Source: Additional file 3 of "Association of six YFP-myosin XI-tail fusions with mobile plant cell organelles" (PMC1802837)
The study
The authors replace the motor and neck domains of six Arabidopsis class XI myosins with yellow fluorescent protein (YFP), express these YFP-tail fusions transiently in plant cells, and examine where the fusion proteins are found and how the signal behaves over time.

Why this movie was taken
It is the time-lapse recording for one fusion, YFP::myosin XI-6 (MYA2) tail, which keeps the coiled-coil region and the rest of the tail to the C-terminus. Nicotiana benthamiana leaves were infiltrated with Agrobacterium carrying the construct and imaged 48 h later by confocal microscopy (63x water objective). Single panel, 256 x 256 pixels. Yellow to yellow-green is YFP; red is chlorophyll autofluorescence, marking chloroplasts (colours as in the paper's figures). Both were excited at 488 nm, without frame averaging. 50 frames; the printed clock runs from 0 to 79.870 s, about 1.6 s per frame if evenly spaced. The movie plays 16 times faster than real time. No scale bar is given.

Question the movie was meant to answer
Where in the cells is the YFP signal, and does its position change over time, and if so how?

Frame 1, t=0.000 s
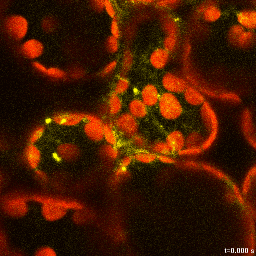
These are chloroplast-rich leaf cells, probably spongy mesophyll judging by their lobed outlines and the dark spaces between some of them. In such cells a large vacuole confines the cytoplasm to a thin cortical layer and a few strands, so the chloroplasts lie against the periphery, seen as discs face-on and as flattened lenses edge-on. Class XI myosins normally walk along actin, hauling organelles and helping drive streaming. The MYA2 tail fusion has lost the motor and neck, so it cannot walk by itself; it keeps the coiled coil, for pairing, and the tail regions thought to bind cargo. Its location should therefore report where the tail binds, and any movement would have to come from something else, such as native myosins on the same organelle, streaming or diffusion.

At the start, the fusion is in two pools: a dim, diffuse one in the cytoplasm, strongest where neighbouring lobes meet, and a few bright bodies much smaller than chloroplasts. Some bodies sit beside or over chloroplasts; one in the left lobe is elongated, possibly two touching. A faint line with a small spot crosses the central lobe, perhaps a cytoplasmic strand. Several neighbouring cells show little YFP, as expected from patchy transient expression. The bodies could be organelles or protein aggregates, and one frame cannot show whether they move.

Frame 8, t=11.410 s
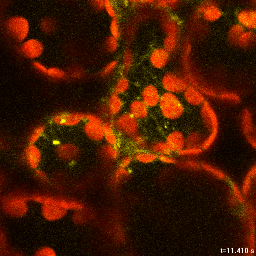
The fusion-bearing bodies move individually through cytoplasm that is otherwise nearly still. The longest run is in the central lobe. A small body climbs the faint strand, covering up to half a chloroplast length between frames, skirts the small middle chloroplast and reaches the contact with its neighbour by 11.4 s, about two chloroplast lengths in about 10 s. A second body crosses the largest chloroplast the opposite way, while a brighter one lingers and then dims.

In the left lobe, the body at the upper edge leaves the peripheral chloroplasts and travels inward about one chloroplast diameter, fastest in the first 3 s, then nearly pausing and creeping on. The elongated body slides beneath the dim chloroplast and blurs, probably leaving the focal plane rather than losing its fusion protein. The body over the upper chloroplast stays put, probably tethered.

With chloroplasts scarcely shifting, bulk streaming or stage drift cannot easily explain such opposed paths. A run that follows a strand suggests an organelle carried on actin, probably by native myosins, since the tail itself is motorless; passive carriage in local flow, or of aggregates, remains possible.

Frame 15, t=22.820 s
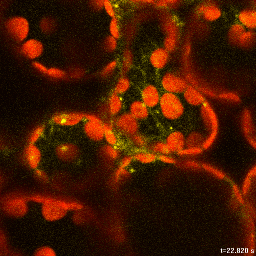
The YFP-tail bodies alternate runs with stops, and the stops tend to fall beside chloroplasts. In the left lobe, the bright body barely moves for about 3 s, then shifts to the edge of the dim chloroplast and by 19.6 s lies over it, where it stays. It dims there, probably because it has settled nearer that out-of-focus chloroplast's depth rather than lost its fusion protein.

In the central lobe, the body that ran up the strand continues. It leaves the contact between two chloroplasts, crosses the gap with a slow spell near 15-18 s, and halts by 21 s beside an edge chloroplast, roughly one chloroplast diameter farther on. It keeps most of its brightness throughout, so one body has now crossed most of the lobe. Another, near the lower end of the strand, hardly moves.

The chloroplasts, and the body over the upper one, hold position, which again weakens bulk flow as the cause. A long run broken by halts favours organelles on actin hauled by native myosins, though actin and organelle identity are unlabelled. Stops near chloroplasts may mean docking, or simply crowding in thin cytoplasm. The faint strands of the central lobe also change shape slightly, suggesting that its cytoplasm is being remodelled.

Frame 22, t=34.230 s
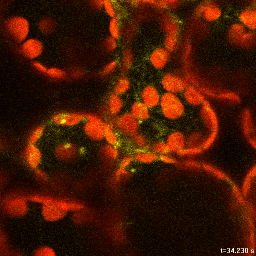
The tail-bearing bodies resume travel after pausing, so contact with a chloroplast looks temporary for some. In the central lobe, the body halted beside the edge chloroplast waits there until about 26 s, about 5 s in all. It then continues onward through the junction with the next chloroplast and is lost by about 33 s. Meanwhile the body at the strand's lower end starts moving, runs back along the strand and, though crowding makes its identity less certain, probably rounds the lower margin of the middle chloroplast by 33 s.

In the left lobe, one body stays at the dim chloroplast, shifting only to its upper rim. The elongated body, until now a faint blur on the chloroplast's far side, moves about half a chloroplast length near 28-31 s and brightens. Its return in a new place suggests that its fading was a loss of focus, not of fusion protein. The body over the upper chloroplast is still held.

Neighbouring bodies thus behave differently amid almost stationary chloroplasts, which fits intermittent engagement of native myosins with actin. The central strand blurs into a diffuse patch. In the cell below, a thin YFP-bearing line now reaches into the vacuolar space from the cell edge, probably a cytoplasmic strand forming or tilting into focus.

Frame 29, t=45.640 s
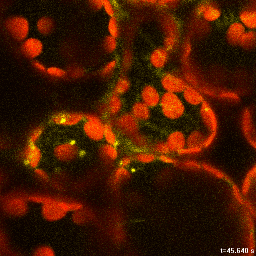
The fusion-bearing bodies still alternate between holding and running. In the central lobe, the body that rounded the middle chloroplast lingers beneath it for about 1.6 s, then travels most of a chloroplast diameter in the next 3 s toward the cytoplasm-rich lower margin, where it is lost from view. A fainter body appears to cross from the contact between two chloroplasts to the largest one by 44 s, though its track is less certain.

In the left lobe, one body works free of the dim chloroplast's rim while its neighbour barely moves. The pair there and the body in the cell below all dim together near 37-40 s and then brighten, just as chloroplasts in the central lobe begin to dim. Such a shared change in separate cells suggests that the tissue is shifting through the focal plane, so this brightening probably reports depth, not new fusion protein. Bodies that become visible beside the left lobe's peripheral chloroplasts by 44-45 s may likewise have been brought into view.

The bodies at the upper chloroplast and in the cell below keep their positions. Lateral runs beside such fixed neighbours cannot come from the focal shift, so they still fit organelles engaging actin intermittently through native myosins. The central patch resolves again into thin strands, so its earlier blurring was reversible.

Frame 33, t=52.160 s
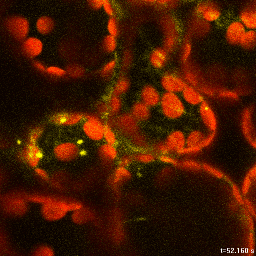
The cell is moving individual tail-bearing bodies in several directions at once. In the left lobe, a faint body below the dim chloroplast brightens as it comes into focus and travels about one chloroplast diameter, fastest near 50 s, before slowing against the outermost chloroplast. Over the same seconds another body leaves that chloroplast's outer side and moves outward a similar distance, so similar sites can receive and release bodies.

The body freed from the dim chloroplast's rim creeps the opposite way, while its neighbour brightens almost in place. That chloroplast brightens too as those of the central lobe go on dimming, so the focal plane is probably still shifting through the tissue and the brighter bodies need not carry more fusion protein. In the cell below, the parked body holds until about 49 s, then moves off about a third of a chloroplast length and fades, so its hold was temporary. The body over the upper chloroplast remains held, and another stays fixed on a chloroplast at the central lobe's far edge.

Opposing paths within one lobe argue further against a single bulk flow, and a focal shift would not move neighbours apart. They fit organelles hauled by native myosins along differently oriented actin, though local flow remains possible.

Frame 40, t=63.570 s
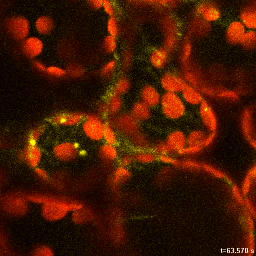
The cell shifts one body from waiting to accelerating travel while close neighbours barely move. In the left lobe, the tail-bearing body that had slowed at the outermost chloroplast holds there for about 5 s in all, until 57 s. It then works along that chloroplast's margin with mostly growing steps, reaching the junction with the next chloroplast by 63.6 s, over half a chloroplast diameter away. Following the margin suggests actin close to the chloroplast, or simply a thin cytoplasmic corridor. Native myosins engaging after a pause remain the likeliest drive.

Of the pair beside the dim chloroplast, one creeps slightly toward it while the other stays put, as does the body over the upper chloroplast. The outward-moving body vanishes by about 57 s, probably by leaving the focal plane. A faint speck also seems to advance along the cytoplasm-rich contact between lobes, though crowding makes its identity uncertain.

In the cell below, the thin YFP-bearing line has kept lengthening, reaching nearly a chloroplast length farther into the vacuolar space than at 41 s. It is probably a strand crossing the vacuole that could carry such traffic. It may be growing, or a tilted strand may be sliding into the optical section; its slow sideways drift fits either.

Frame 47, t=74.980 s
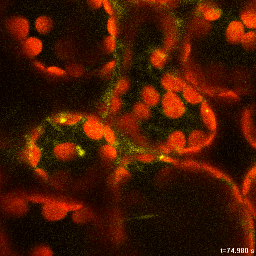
The cell keeps one tail-bearing body travelling after its halt while others stay close to where they were. In the left lobe, the body at the chloroplast junction moves outward nearly two-thirds of a chloroplast diameter in 8 s. It pauses near 65-67 s, then resumes at about the pace it had before, dims and is gone by 73 s, probably following cortical cytoplasm out of the focal plane. Stopping and restarting at one speed suggests a drive that switches on and off.

The pair beside the dim chloroplast draws together from 65 s, looks like a single compact body near 73 s, then elongates again. That reversal favours touching or overlap in depth over stable fusion, though the optical section cannot resolve their membranes, if they have any. The body over the upper chloroplast remains held.

Where the central lobe meets the cell below, another body appears within one frame by 73 s and then barely shifts, having arrived quickly or come into focus. Along the cytoplasm-rich contact between the left and central lobes, a speck appears to advance about half a chloroplast length between 73 and 75 s, so this corridor probably carries traffic too. The YFP-bearing strand below persists, outlasting individual runs. Native myosins on actin still best explain this selective movement among nearly stationary chloroplasts.

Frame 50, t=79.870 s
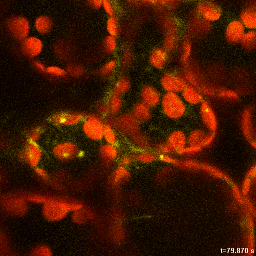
The cell pulls the touching pair of tail-bearing bodies apart, sending one across the neighbouring chloroplast while its partner stays almost in place. This shows that the compact body near 73 s was two bodies touching or overlapping, not a stable fusion. By 76.6 s the mover is over the chloroplast's near edge and by 78.2 s over its middle. It then turns toward the lower margin and dims, probably as it changes depth. It must be in the thin cytoplasm over or under the chloroplast, which does not move with it. The speck on the contact between lobes also seems to run on, another half chloroplast length by 76.6 s, then slows and is lost.

Each step across the chloroplast covers roughly a third of its length. If chloroplasts here are about 5 micrometres long, that is near 1 micrometre per second. Golgi, mitochondria and peroxisomes average about that in N. benthamiana, but so do inert protein inclusions, apparently carried by flow (PMC4591342), so speed alone cannot tell an organelle from an aggregate. The turn could mark a switch between actin tracks or a bend in local flow.

The bodies at the upper chloroplast and at the junction with the cell below hold still. Over the whole movie, the fusion thus marks a diffuse cytoplasmic pool and discrete bodies that pause and run independently, most simply organelles still moved by native myosins; their identity remains unknown.

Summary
In these leaf cells, large vacuoles press the cytoplasm into a thin layer around the chloroplasts. The YFP-MYA2 tail lies in a diffuse cytoplasmic pool and on a few bodies much smaller than chloroplasts. Having no motor, it cannot walk, so the bodies must be moved by something else, most simply native myosins on actin. Between 0 and 23 s, a body in the left lobe runs inward and halts at a central chloroplast, while one in the central lobe runs up a strand and across most of the lobe. It halts for about 5 s at an edge chloroplast, then goes on by 31 s. From 24 to 41 s, another probably runs back along the strand and on toward the lower margin. Around 50 s, bodies in one lobe travel in different directions. From 57 to 73 s, one follows the outermost chloroplast's margin, then vanishes outward. Two bodies touch near 73 s, and by 80 s one has crossed onto the neighbouring chloroplast while its partner stays. A body at the upper chloroplast holds throughout. Chloroplasts shift only slightly in plane, arguing against bulk streaming or stage drift, although the focal plane appears to move through the tissue between about 40 and 55 s.

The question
The YFP-tail is in diffuse cytoplasm, strongest where lobes meet, and on discrete bodies near or over chloroplasts; the chloroplasts themselves show no general labelling. Body positions change through individual runs and pauses, in differing directions, while some bodies stay put. The movie answers clearly that the signal moves, but only partly where it is, since body identity is unknown. The frames from 0 to 22.8 s show relocation in both lobes, before the focal shift; those between 45.6 and 79.9 s show moving bodies beside held ones. Native myosins and actin are inferred. Many brightness changes are probably focal: the elongated body fades, moves and returns, so disappearances do not show fusion protein leaving bodies.

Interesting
1. The body at the upper chloroplast stays within a fraction of its own width for 80 s while neighbours travel. It could be tethered to the chloroplast or cortex, or be an immobile aggregate. I am confident it stays, unsure why. Organelle markers (class XI myosins share a role in peroxisome transport, PMC2504477), z-stacks and actin disruption would help separate these.

2. Bodies loaded with motorless tail still run, often near 1 micrometre per second and briefly faster if chloroplasts are about 5 micrometres long. Native motors may remain on them, or the tail may inhibit only weakly: XI-K tail slows Golgi and peroxisomes (PMC4033215), whereas MYA2's effects were moderate by comparison (PMC2504477). Flow is a rival, since inert inclusions move at organelle speeds (PMC4591342). The companion recordings of a peroxisome marker and of the tail without its coiled coil also mix parked and running bodies, so such motion does not need the coiled coil. Motion is certain, its cause only probable. Compare calibrated speeds across expression levels, with inert particles and latrunculin.

3. A thin YFP-bearing line in the cell below emerges at about 20-28 s, shortens briefly, then lengthens by nearly a chloroplast length from 41 to 65 s. Its first appearance precedes the main focal shift, but its later lengthening overlaps it, so it may be a transvacuolar strand forming or a tilted one sliding into focus. I am moderately sure it is a strand. Test with actin and tonoplast markers in z-stacks over time.

